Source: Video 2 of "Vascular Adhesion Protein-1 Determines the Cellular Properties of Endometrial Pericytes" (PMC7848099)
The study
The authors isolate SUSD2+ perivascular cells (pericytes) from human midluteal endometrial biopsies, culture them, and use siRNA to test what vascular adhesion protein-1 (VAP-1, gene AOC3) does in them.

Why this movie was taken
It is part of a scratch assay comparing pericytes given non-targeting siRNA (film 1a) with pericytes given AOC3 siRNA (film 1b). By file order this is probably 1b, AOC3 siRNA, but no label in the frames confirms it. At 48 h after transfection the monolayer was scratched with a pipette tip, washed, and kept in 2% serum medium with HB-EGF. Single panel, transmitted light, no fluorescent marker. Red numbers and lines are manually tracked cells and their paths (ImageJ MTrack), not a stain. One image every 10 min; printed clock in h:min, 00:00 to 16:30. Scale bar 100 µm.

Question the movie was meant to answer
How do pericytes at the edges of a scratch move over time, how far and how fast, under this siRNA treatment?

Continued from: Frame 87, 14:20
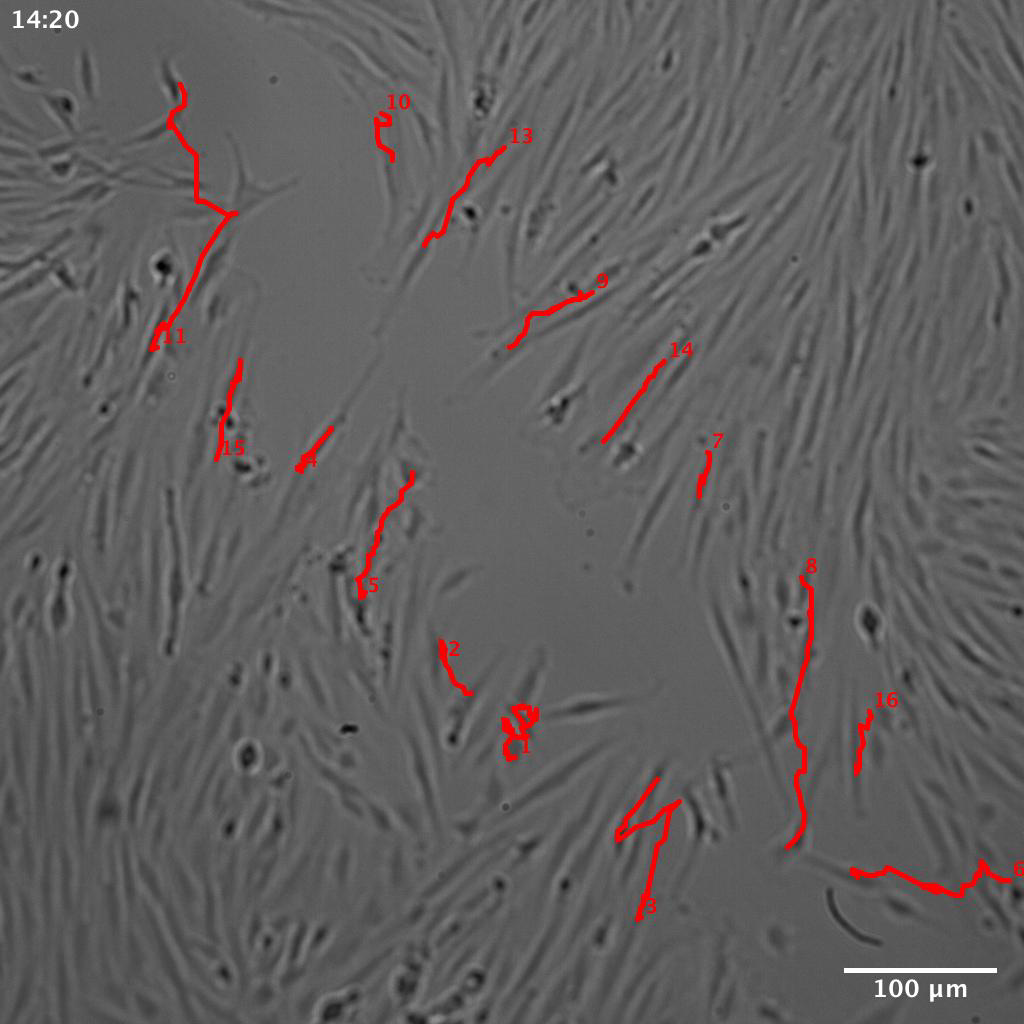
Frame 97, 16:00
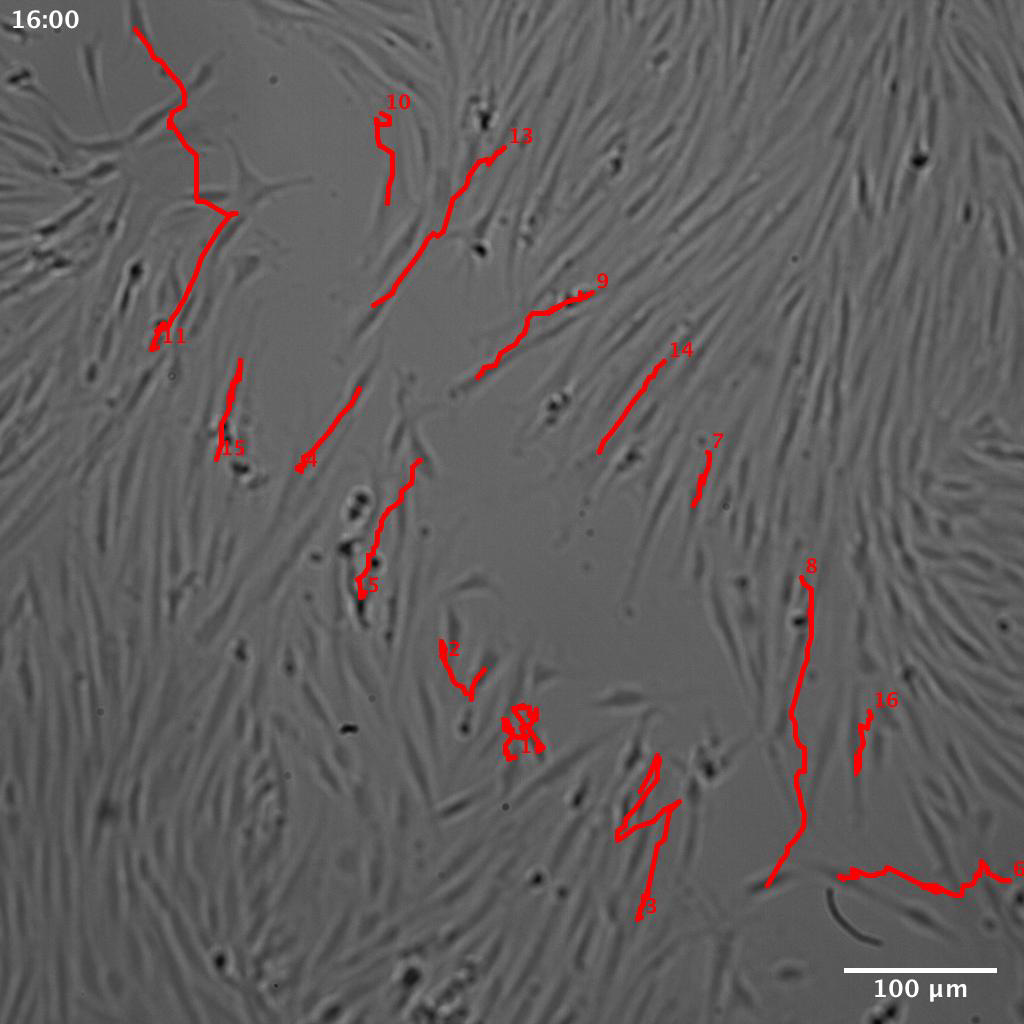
The pericytes spanning the upper wound now haul their bodies along that line, nearly joining the sheets at one crossing. Cell 13 travels about 50 µm, mostly between 14:40 and 15:30, while 4 approaches steadily by over 30 µm, leaving only a narrow gap between its tip and 13. This strongly supports anchor-then-pull, though the tips may have gripped substrate rather than each other. Cell 9 gains nearly 30 µm, and by 15:40 a fine process from a cell beyond 5 reaches its tip, probably starting another bridge.

A crossing forms in the lower corridor too. The cell that had extended a process from beside 8 leaves its sheet and moves across, joining the leading cells beyond 3 by 15:00.

Elsewhere closure stays uncoordinated: 10 and 8 each move nearly 30 µm, 3 reverses again after 15:10, and 7, 14 and 16 scarcely advance. The central corridor between these crossings remains open.

Beside 5, a cell rounds up by 15:30 and becomes two adjoining bodies by 16:00. On the sheet side of 8, another is two-lobed at 14:30 and respreads as a pair by 15:30, with more in the opposite sheet. Proliferation therefore adds cells despite low serum, so closure does not measure motility alone.

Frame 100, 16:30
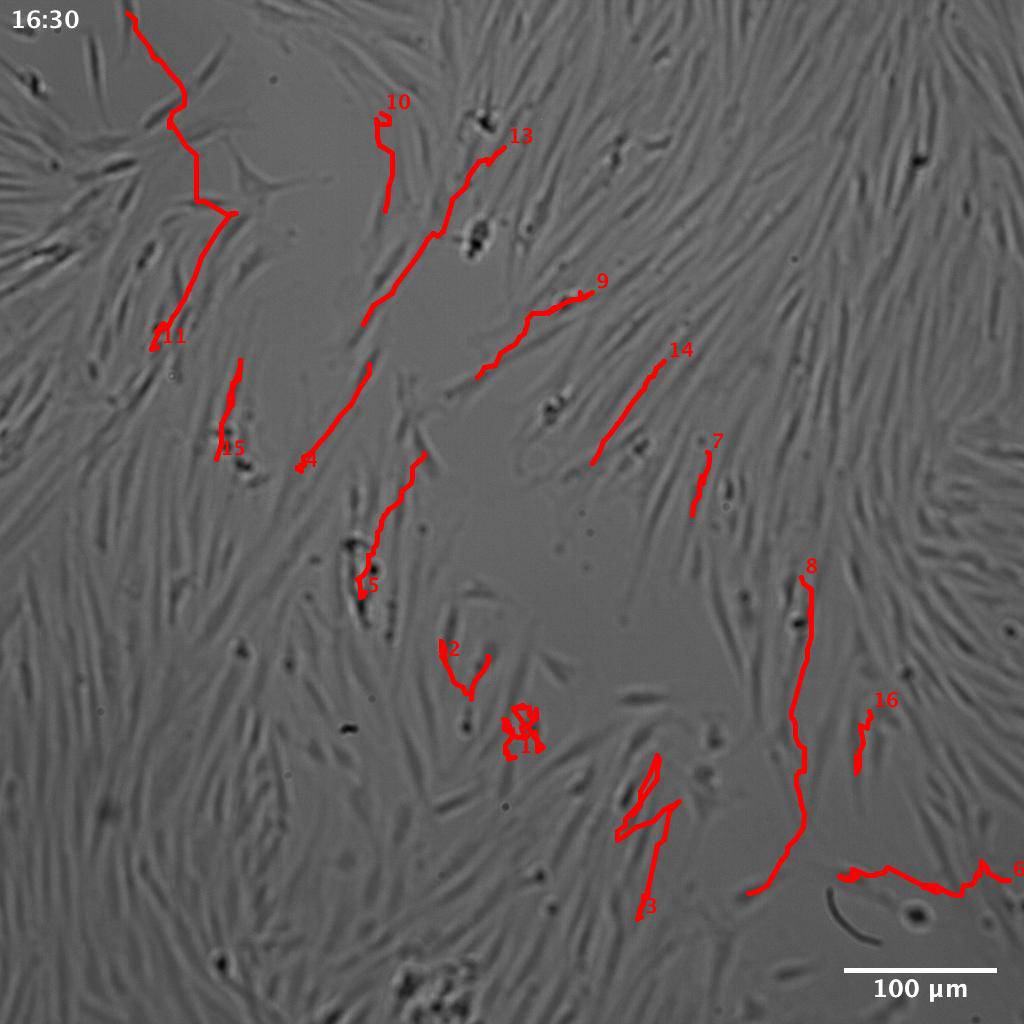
The pericytes crossing the upper wound almost complete the link by film's end. Cell 13 advances about 15 µm and 4 nearly 20 µm, roughly halving the distance between their track ends to about 25 µm. Their tips now sit slightly offset, so they may slide past each other rather than meet head-on; firm adhesion is not shown. The lower crossing does not hold: the cells that met beyond 3 contract into compact, separate bodies by 16:30. Cell 9 stalls at its crossing, 3 retreats about 25 µm toward its own sheet, and 8 curls off the margin. The central corridor stays open after 16.5 h.

Beside 5, the paired bodies flatten and pale by 16:30, as the earlier daughters did. A spindle near 6 rounds up by 16:30, and behind 13 another cell draws in around a compact body already lying there; their fates lie beyond the film.

Closure therefore comes from intermittent, individually steered migration plus proliferation. Whether VAP-1 loss shapes this needs the control film.

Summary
Endometrial pericytes narrow a wound here mostly as individually steered cells, with division behind the edge adding to them. Scratching freed the edges of two aligned sheets at 00:00. Until about 04:20 the edge cells mostly respread, recovered from rounding and sent out processes while their bodies stayed behind. From about 06:30 some bodies followed, often along an earlier process and in bursts, and by 08:40 a group beyond 11 had pushed out together. This fits protrusion, adhesion, actomyosin contraction and abrupt rear release, although none of those molecules is visible. By 10:50 cells that had left their neighbours, such as 3, were turning back, whereas 8 travelled far along the margin. From 13:50 the processes of 13 and 4 nearly spanned the upper gap, and their bodies closed along that line to about 25 µm apart by 16:30. A crossing in the lower gap at 15:00 came apart again. At least 20 cells rounded, pinched into two bodies and flattened. Cell-free area fell by roughly two thirds, from about a third to about a tenth of the field, but the centre stayed open.

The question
The movie largely answers how far and how fast. Over 16.5 h, start-to-end displacement for the 15 tracks ranges from about 15 µm (1) to over 200 µm (8 and 11). The median is near 80 µm, or roughly 5 µm/h net. Cell 8 averages about 13 µm/h; 13 covers about 147 µm, 7 and 16 only about 40 µm. Cell 3 travels about 250 µm for a much smaller net gain. Cell 14, slow in every interval, still crept about 80 µm. The 00:00, 10:50 and 16:30 frames show this best. Track 11 is doubtful after about 09:30, and the cell that divided at 13:40 lay against the tip of track 5, so which one was followed is uncertain.

In the companion film, by file order probably the control, the tracks add up to roughly 1.5 to 2 times the length over the same time, and the cell-free area falls from about 38% to 7% of the field, against about 32% to 10% here. This agrees with the authors' caption that AOC3 knockdown impairs migration. It is one field each, with treatment unlabelled and knockdown not shown, so these two films alone do not establish the effect.

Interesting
First, alignment with neighbours may set direction more than open space does. Cell 8 follows the margin, 14 continues along its stream, and 3, once isolated, reverses. I am moderately confident. Scratching parallel and perpendicular to cell alignment, or on micropatterned lines, would test this.

Second, opposing processes may guide cells toward each other, as 13 and 4 suggest from 13:50 and 9 and a cell beyond 5 from about 15:40. This could reflect contact or matrix tracks, perhaps relevant to how pericytes span vessels. Confidence is low, because shared orientation could produce the same meeting and the lower crossing did not last. Membrane labels, N-cadherin and fibronectin staining, and cutting one process by laser would discriminate.

Third, pericytes divide in low serum. I found three clear divisions before 08:00 and the rest afterwards, mostly inside the sheets; a cell reaching out near 4 withdrew its process to divide at 13:40. I am confident of the divisions, but not of their cause. HB-EGF or recovery from the scratch could drive them, and divisions also occur in the companion film, so they are not peculiar to this treatment. A histone reporter, and EGFR or proliferation inhibitors, would show how much of the closure they contribute.

